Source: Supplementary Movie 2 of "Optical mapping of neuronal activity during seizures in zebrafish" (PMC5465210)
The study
The authors use zebrafish larvae carrying a fluorescent calcium indicator in their neurons to record brain activity and tail movement, without drugs and with the convulsant pentylenetetrazole (PTZ).

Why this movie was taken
It is the control recording, for comparison with larvae in PTZ. One 4-day-old Tg(elavl3:GCaMP6s) larva lies in fish water with no PTZ and no paralysing agent, dorsal side up. The head is held in agarose and the tail is free. GCaMP6s is expressed in all neurons and becomes brighter when calcium rises, which follows neuronal firing; here it is shown in grey. Signal from spinal cord neurons also helps make the tail visible. Single panel showing the whole larva, brain at the top and tail pointing down. Wide-field fluorescence at low magnification (2.5x objective), so light from different depths is projected onto one plane. Whole-larva recordings were made at 33 frames per second with 5 ms exposure; this movie covers 2 min 31 s. The file has 5000 frames. No clock or scale bar is visible.

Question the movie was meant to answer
In an untreated larva, does the tail move, in what way, and does brain fluorescence change when it does?

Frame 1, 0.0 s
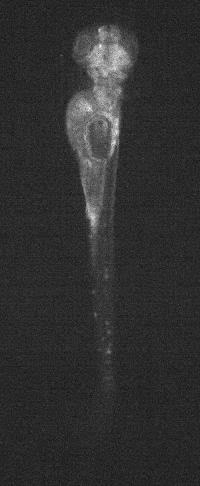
This 4-day-old larva has a working motor system. Brainstem neurons, including reticulospinal cells, send descending commands to the spinal cord (PMC10545542), where interneurons and motor neurons drive the trunk muscles of the left and right sides in alternation. Zebrafish larvae swim in brief bouts separated by pauses of about one to two seconds (PMC6989119), and touch or other strong stimuli can evoke large escape bends. Because the larva is unparalysed and only its head is held, the recording can test whether spontaneous tail movement comes with a rise in neuronal calcium when no convulsant is present.

The larva is probably already moving its tail: the head, trunk and near part of the tail are sharp, while the distal third is smeared and faint, as expected if trunk muscle is swinging it. GCaMP6s marks the densely packed neurons of the brain between the darker eyes, while the thin, faint cord and scattered small spots, possibly individual neurons or pigment cells, trace the tail. The inflated swim bladder forms the dark oval in the trunk. The bright belly beside it, bulging to one side as if the body is slightly rolled, is probably yolk and gut autofluorescence rather than neuronal activity. Brain brightness in a single frame combines indicator expression, resting calcium and projected depth, so it serves only as a baseline for later changes.

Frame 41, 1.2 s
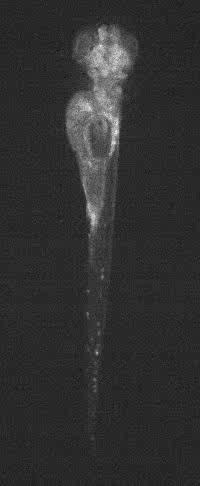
The larva finishes a tail movement that was already under way at the start. Its distal tail is displaced about one tail width away from the belly bulge at 0.0 s, and within 0.3 s it has swung back into a slight lean toward the bulge, which it then holds almost still to 1.2 s. Trunk muscle on the side away from the bulge had probably shortened; elastic recoil, contraction of the opposite side, or both could have brought the tail back. Only one bent position is caught, so a single flick cannot be told from the last beat of a swim bout.

The distal tail is smeared and faint while it moves and sharpens once it settles, so the clearer tail spots need not mean spinal firing. The brain shows no obvious GCaMP6s rise, though a few active reticulospinal cells could be lost in this projected signal, and whatever preceded the movement lies before the recording.

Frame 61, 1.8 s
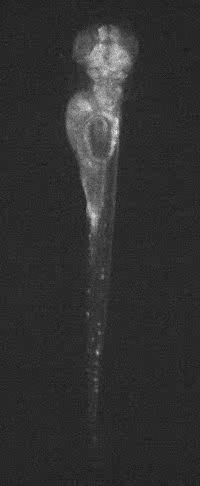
The larva makes a brief spontaneous tail flick. From a still posture, its free tail swings toward the belly-bulge side, bending from just behind the gut and displaced about two tail widths in its distal part, and by 1.8 s it is back almost where it started. Trunk muscle on that side probably shortened under motor neuron drive, with passive stiffness or opposite-side contraction restoring the tail. Only one bent position is caught, with the distal tail blurred by motion. Larval tail beats typically last tens of milliseconds, so this could be a single flick or one phase of a short swim bout. With the opening movement, which was to the other side, it shows that both sides can bend the tail.

The brain shows no clear GCaMP6s rise during the bend or in the moment after it. GCaMP6s takes time to brighten, so about 0.2 s is too soon to rule out a response to this movement. The tail spots regain their spacing and similar brightness, so their blurring reflects movement rather than firing.

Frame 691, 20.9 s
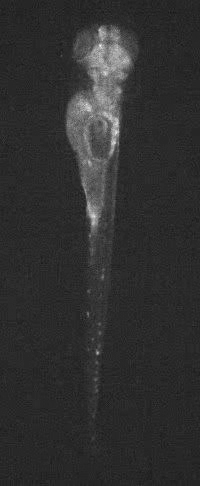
The larva moves its tail again and again, in brief spontaneous bends at about 6.8, 8.2, 10.1, 12.3, 15.0 and 19.3 s, with a much smaller one at 13.6 s. Most swing toward the belly bulge, by up to about two and a half tail widths distally; the 8.2 s bend goes the other way. Each is caught in a single view and is over by the next, about 0.3 s later, which suits the short swim bouts of larvae, separated here by 1.4 to 5 s. The repeated return to the same slight lean makes this the passive resting posture.

Motor neurons and their descending inputs do raise the calcium signal, but only slightly. In the half second after a bend, GCaMP6s along the midline hindbrain rises by about 1.4% and in the rostral spinal cord by about 2% on average, while the belly does not change. The rise comes when the tail is back at rest, so movement does not explain it. In other larvae, hindbrain cells are active in step with swimming (PMC6134141). Separately, the forebrain is about 10% brighter at 2.5 to 5 s than later, with no matching change in tail movement.

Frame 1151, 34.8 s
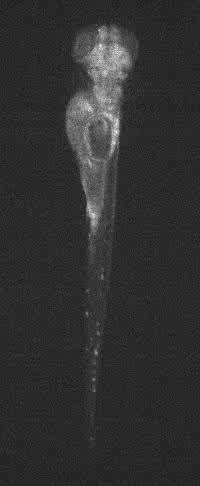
The larva keeps making short spontaneous tail movements, at about 21.8, 23.4, 27.2, 30.0, 32.4 and 33.8 s, each over within about half a second and separated by 1.4 to 4 s of stillness. At 30.0 and 32.4 s the tail just behind the gut is displaced away from the belly bulge, while the blurred tip curves past its resting line to the opposite side, at 32.4 s by about three tail widths. The weak bend at 27.2 s has the reverse pattern. Opposing bends along one tail fit a wave of contraction travelling tailward, with spinal circuits alternating left and right muscle. Water drag on a flexible tip could add to the lag, but the overshoot implies active bending or an earlier opposite swing, so these are probably beats within swim bouts.

Hindbrain and rostral cord GCaMP6s again rises by about 1.5% in the half second after the movements, consistent with brief descending commands and spinal firing. Neurons at the lateral edge of the midbrain, probably tectum, on the side away from the bulge, stay brighter by several per cent for a few seconds, starting just before 21 s. No prolonged brain-wide discharge is visible.

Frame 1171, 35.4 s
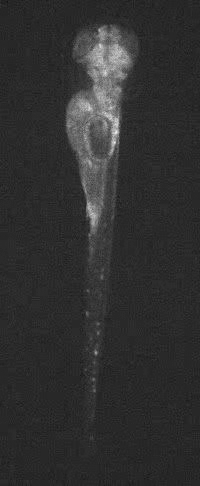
The larva moves its tail again about 1.4 s after the last movement, probably as another short swim bout. It is straight and sharply resolved at 34.8 s. At 35.1 s the tail behind the gut is shifted slightly away from the belly bulge, while the blurred distal third sweeps well toward it; by 35.4 s it is back in place. This repeats the opposing bends of 32.4 s, strengthening the case for a tailward wave driven by alternating left and right motor neurons over passive drag alone. The movement fits within about half a second, as expected for a larval bout, though its beats cannot be counted.

The tail returns to the same lean it had before the movement, so this is probably its resting posture, with small shifts between bouts.

Brain GCaMP6s shows no rise that stands out in the single moment seen after the movement. That is expected if the response is again only one or two per cent: it emerges when several movements are averaged, but one movement is barely above the noise, and the indicator may not have peaked yet.

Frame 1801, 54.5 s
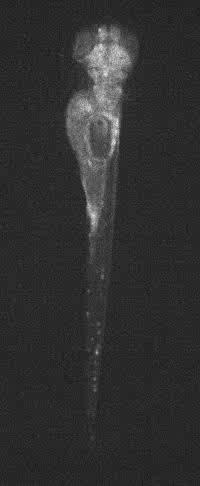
The larva first pauses, then resumes swimming-like movements, and its brain brightens clearly. After the 35.1 s movement the tail is still for about 8 s, and hindbrain GCaMP6s sinks by about 4%, as expected when motor drive lapses. Brief bends follow at about 43.0, 44.7, 47.4, 48.8 and 51.5 s, to both sides; at 48.8 s the tail behind the gut shifts away from the belly bulge while the smeared tip sweeps far toward it, the opposing shape seen before.

Within about 0.3 s after the 48.8 s movement, midbrain and hindbrain begin to brighten together, reach roughly 8 to 11% above their previous level by about 50 s, and stay high to about 53 s before starting to fall. The forebrain changes by only about 2%, and the belly not at all, so this is widespread neuronal calcium rather than a change in focus or illumination. It greatly exceeds the usual one to three per cent after a bend, yet the tail makes only ordinary brief bends, so most of this firing is probably not extra motor command. Sensory feedback, or a shift in arousal that set off both, are possible explanations.

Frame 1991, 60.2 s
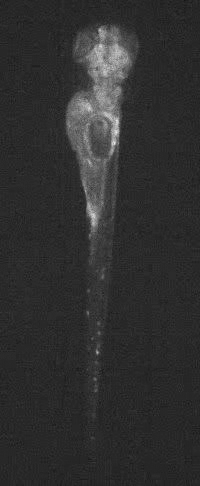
The larva's brain returns toward baseline while its tail rests and then begins to move again. Midbrain and hindbrain GCaMP6s fall steadily from the raised level of the last interval, to near their earlier values by about 57 to 59 s. The tail stays in its slight lean until 57.2 s, nearly 6 s after its last movement, so the calcium is clearing during motor quiet, at a pace set by slow indicator decay and perhaps some lingering firing.

Two weak movements then occur. At 57.2 s the distal tail is shifted about half its width toward the belly bulge, and at 58.8 s the tail behind the gut shifts toward the bulge while the blurred tip swings away from it. This is a clear opposing bend with the handedness reversed from most earlier ones, which is what alternating left and right motor neurons should produce when a different phase of the beat is caught. Hindbrain and cord rise by about 1 to 3% after the second movement, the usual small response, with no new brain-wide rise.

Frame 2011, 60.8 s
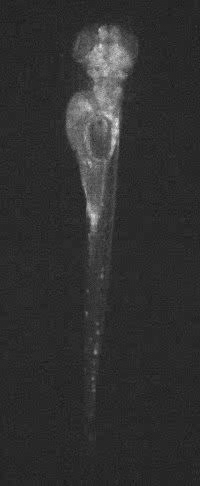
The larva makes another brief spontaneous tail movement, about 1.6 s after the last one, a pause typical of larval swimming. The tail is still at 60.2 s. At 60.4 s the part behind the gut is displaced slightly away from the belly bulge while the blurred distal third sweeps far toward it, and by 60.6 s the tail is sharp and nearly straight. The whole movement therefore fits within about 0.4 s, as expected for a short swim bout.

Opposing bends along one tail again favour a tailward wave of alternating left and right contraction, although one view cannot count beats. This bend has the opposite handedness to the one at 58.8 s, so a fixed turning bias is unlikely; each view probably catches whichever phase of the beat is under way. The tail settles slightly nearer the bulge, probably incomplete recoil.

Brain GCaMP6s shows no clear rise through 60.8 s; the small hindbrain and cord response usual after a movement would still be developing and would barely exceed the noise in one movement.

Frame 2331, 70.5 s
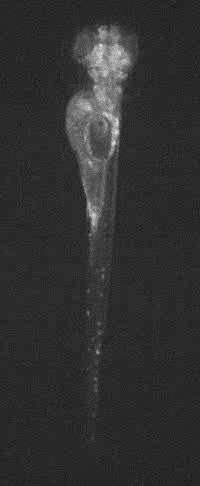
The larva moves its tail repeatedly rather than resting: brief bends appear at about 61.8, 64.3, 66.2, 67.6 and 69.2 s, with still, sharply resolved posture between them. The first goes away from the belly bulge, the next three toward it, by up to about two and a half tail widths distally. At 69.2 s the tail behind the gut shifts away while the tip sweeps toward the bulge, the opposing shape that suggests a tailward wave. Pauses of 1.4 to 2.4 s match a run of spontaneous swim bouts.

Hindbrain GCaMP6s rises about 2% on average in the half second after these movements, and the rostral cord about 1%. Over the same seconds the brain as a whole climbs gradually by about 4%, most in midbrain and forebrain. Because GCaMP6s decays slowly, closely spaced bouts could add up, but the forebrain and midbrain show little or no response to single movements, so a slow change in background activity is also likely. The rise is far from a large, prolonged discharge.

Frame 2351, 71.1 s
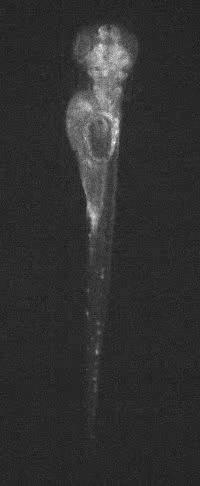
The larva makes another brief spontaneous tail movement, about 1.6 s after the last one, continuing its run of short bouts. The tail is still at 70.5 s, bends toward the belly bulge from just behind the gut by 70.7 s, and is back in its resting lean by 71.0 s, a duration within about half a second that suits a short swim bout or a single flick.

Trunk muscle on the bulge side is probably shortening under motor neuron drive. The blurred distal third turns back parallel to the body instead of continuing the bend, so the tip lags the tail ahead of it, from either a tailward contraction wave or water drag. The tail behind the gut now moves toward the bulge, where at 69.2 s it moved away, so successive movements are caught in different beat phases or start on different sides.

The rostral cord brightens by a few per cent as the tail comes to rest, within the range of its usual small response, but a single movement is barely above the noise. Other brain regions show no clear rise by 71.1 s.

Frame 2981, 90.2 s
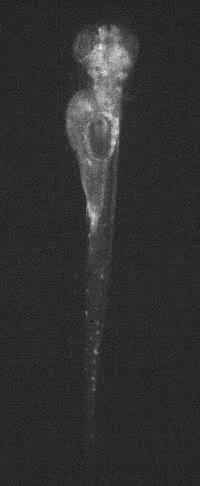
The larva's brain and tail come apart, then rise together. After a bend at 72.5 s the tail is still for about 7 s. During this pause, neurons at the lateral edge of the midbrain on the side away from the belly bulge, probably tectal, fire as a local group: GCaMP6s there jumps about 17% between 73.8 and 74.6 s and fades by about 77 to 79 s. The matching edge on the other side changes little, and hindbrain GCaMP6s keeps falling. No movement follows for over 5 s, so this is not a motor command. Tectal groups fire spontaneously in other larvae (PMC6021757).

Brief bends resume at about 79.8, 81.7, 84.7, 86.4, 88.8 and 89.9 s, mostly toward the bulge, and the hindbrain rises about 1.5 to 2% after them on average. At 88.8 s the tail behind the gut moves toward the bulge while the tip trails away. From about that moment the brain brightens broadly: by 90 s the midbrain on the bulge side has gained about 9% and the hindbrain about 4 to 5%. The rise begins with that movement to within the 0.3 s between views, so which came first is unresolved.

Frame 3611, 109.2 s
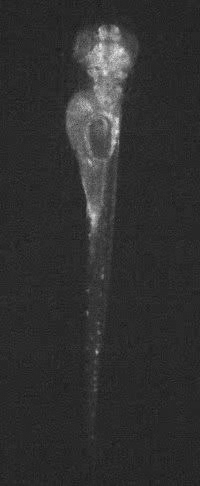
The larva is now more active in both tail and brain. It bends its tail about twelve times in 19 s, at intervals of 0.8 to 2.4 s, to both sides. At 94.8 and 98.9 s the tail behind the gut leans toward the belly bulge while the tip sweeps away from it; at 103.5 and 107.9 s the pattern reverses. Both phases of a tailward wave are therefore seen, as alternating left and right motor drive predicts.

Midbrain GCaMP6s stays about 5 to 10% above its level before 88 s, and the hindbrain peaks near 11% at 92 to 94 s, with brightening continuing along the rostral spinal cord. The hindbrain then falls partly back although the movements continue. Between about 95 and 97 s the paired forebrain lobes brighten by about a quarter, then settle about 10% above their earlier level. The tail does not change its manner of moving then, so the forebrain surge is probably not a direct motor command. The head stays in place and the belly does not brighten, so these changes reflect neuronal calcium. A state of raised arousal could link more frequent bouts with wider brain activity, but this one coincidence cannot show cause.

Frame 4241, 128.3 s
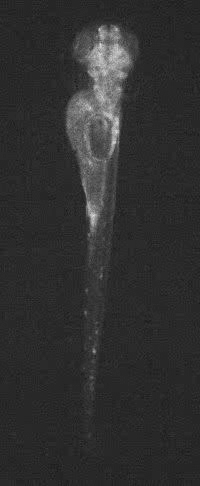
The larva continues its run of short bouts without a long pause: about fifteen tail movements occur between 109.5 and 128.0 s, one every 1.1 to 1.9 s. They go to both sides. At 112.4 s the tail curves away from the belly bulge with its spots softened but still separate, so it was perhaps near the turning point of a beat. At 121.9 s the tail just behind the gut shifts slightly away from the bulge, while the smeared distal part sweeps more than two tail widths toward it. At 123.1 s the arrangement is reversed. These opposing bends suggest swim beats driven by alternating left and right motor neurons, caught in different phases.

Each movement is still brief, so the larva swims more often rather than longer. Hindbrain GCaMP6s gains about 1% after a movement on average, less than before, perhaps because closely spaced bouts leave it little time to fall. Forebrain, midbrain and hindbrain stay raised relative to the first minute and a half, the midbrain then easing by about 5% from about 118 s. The lateral midbrain edge that fired at 74 s brightens again, by about 8%, near 114 s.

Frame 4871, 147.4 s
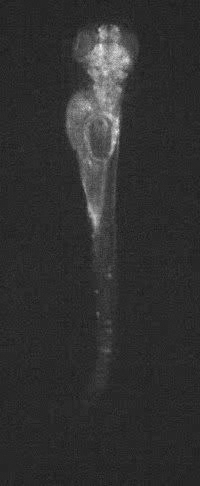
The larva keeps bending its tail almost rhythmically, about fifteen times in 19 s, with most pauses between 1.1 and 1.6 s. From 129.4 to 133.8 s the movements come about 1.1 s apart, all with the tail behind the gut moving toward the belly bulge or staying near its line. At 137.6 s the near tail leans toward the bulge while the tip sweeps far away from it. At 147.4 s a movement is in progress: the tail behind the gut bends away from the bulge, its spots smeared sideways, and the tip lags back toward the resting line, from water drag or a tailward contraction wave.

The brain changes by region. Midbrain GCaMP6s is at its lowest since 88 s at about 131 to 134 s even though the bouts are at their most regular, so bout rate alone does not set it. The lateral midbrain edge away from the bulge then jumps by about 16% from 134.9 s, about half a second before a large swing toward the bulge at 135.4 s, and again just before the 147.4 s movement. The forebrain brightens by about 10% to 137 s and later falls back. The hindbrain gains about 7% after the 137.6 s movement, one of its largest single responses.

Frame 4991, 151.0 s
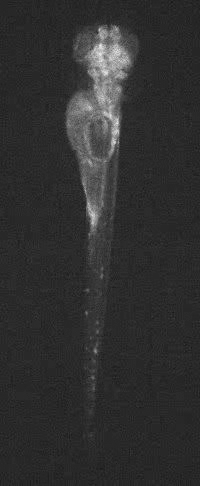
The larva completes the movement under way at 147.4 s, its tail back in the usual slight lean by about 147.7 s, and then moves three more times. At 148.5 s the distal tail swings about two tail widths away from the belly bulge, and the tip still further, while the part behind the gut shifts slightly toward it. Smaller bends follow away from the bulge at 149.6 s and toward it at 150.7 s. Each is over within about 0.5 s, with elastic recoil or opposite-side contraction restoring the tail.

The lateral midbrain group that began to brighten just before 147.4 s peaks about 20% above its earlier level near 148 s and fades slowly, while the rest of the midbrain gains a few per cent. The hindbrain rises by about 2% and the cord by about 3% after the 148.5 s bend.

Across the recording, this untreated larva makes about eighty brief tail movements, probably an undercount. Averaged over them, GCaMP6s rises by about 1.3% in the hindbrain and rostral cord just after a bend, in about 85% of cases above the level before it. Larger, regional calcium changes also occur, but only some begin with a movement.

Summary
This larva moves its free tail when brainstem neurons command spinal circuits, which alternately activate left and right trunk muscle. It was already moving at 0.0 s and went on to make about eighty brief spontaneous tail movements, each usually over within about half a second, returning every time to a slight lean toward the belly bulge. Pauses were typical of larval swim bouts (one to two seconds in PMC6989119). Until about 88 s they were variable, usually near 1.8 s but as long as 7 to 8 s (35.1 to 43.0 s and 72.5 to 79.8 s). Afterward they were shorter and more regular, near 1.4 s and never above about 2.5 s. Bends went to both sides, somewhat more often toward the bulge. In about twenty movements the near tail and the tip bent in opposite directions, which suggests a tailward contraction wave, although drag may contribute.

Brain GCaMP6s did change. A small rise in hindbrain and rostral cord followed most movements. Midbrain and hindbrain brightened by about 8 to 11% for several seconds after 48.8 s, and the brain rose again from about 88.5 s and stayed mostly raised. The forebrain lobes gained about a quarter between 95 and 97 s. A lateral midbrain group fired on its own at 74 s and again near 114, 135 and 147 s.

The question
The movie answers most of it. The tail of this untreated larva moves often, in short bends to either side separated by rest. Many are probably swim bouts, but views about 0.3 s apart cannot count beats or exclude missed bouts.

Brain fluorescence does rise when the tail moves, but only slightly: in the half second after a bend it gains about 1.3% in the midline hindbrain and the rostral spinal cord, in about 85% of movements. The belly does not change and the head stays in place, so this is probably motor-related calcium rather than movement; it may include sensory feedback. The forebrain shows no such response, and the midbrain very little. The larger changes are slower and regional, and have no fixed relation to single movements. Percentages are approximate, because the display scale is not calibrated. No sudden brain-wide discharge like that in the 15 mM PTZ recording appears. In the 1 mM PTZ recording the tail movements are grouped into clusters lasting seconds, most accompanied by a rise in brain signal; here they are brief and well separated.

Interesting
First, movements became more frequent from about 88.5 s, just as midbrain and hindbrain calcium stepped up. A change in arousal could drive both. This is one coincidence in one larva, and the slower ups and downs of the brain otherwise did not follow bout rate, so my confidence is moderate that the state changed and low about its cause. Longer recordings of many larvae would test it.

Second, the lateral midbrain on the side away from the bulge, probably tectum, fired abruptly at 74 s without any movement for over 5 s, but about half a second before the bends at 135.4 and 147.4 s. In other larvae, spontaneous tectal groups can precede tail flips, mostly toward the opposite side (PMC6021757). Two cases could be chance when bends are this common. Light-sheet or two-photon imaging with full-rate tail tracking could separate spontaneous from motor-linked firing.

Third, opposing bends occurred with both handedness, so they give no sign of a fixed turning bias; each view probably catches whichever beat phase is under way. The excess of bends toward the bulge could come from body roll or mounting. Tracking remounted larvae at full rate would test this.

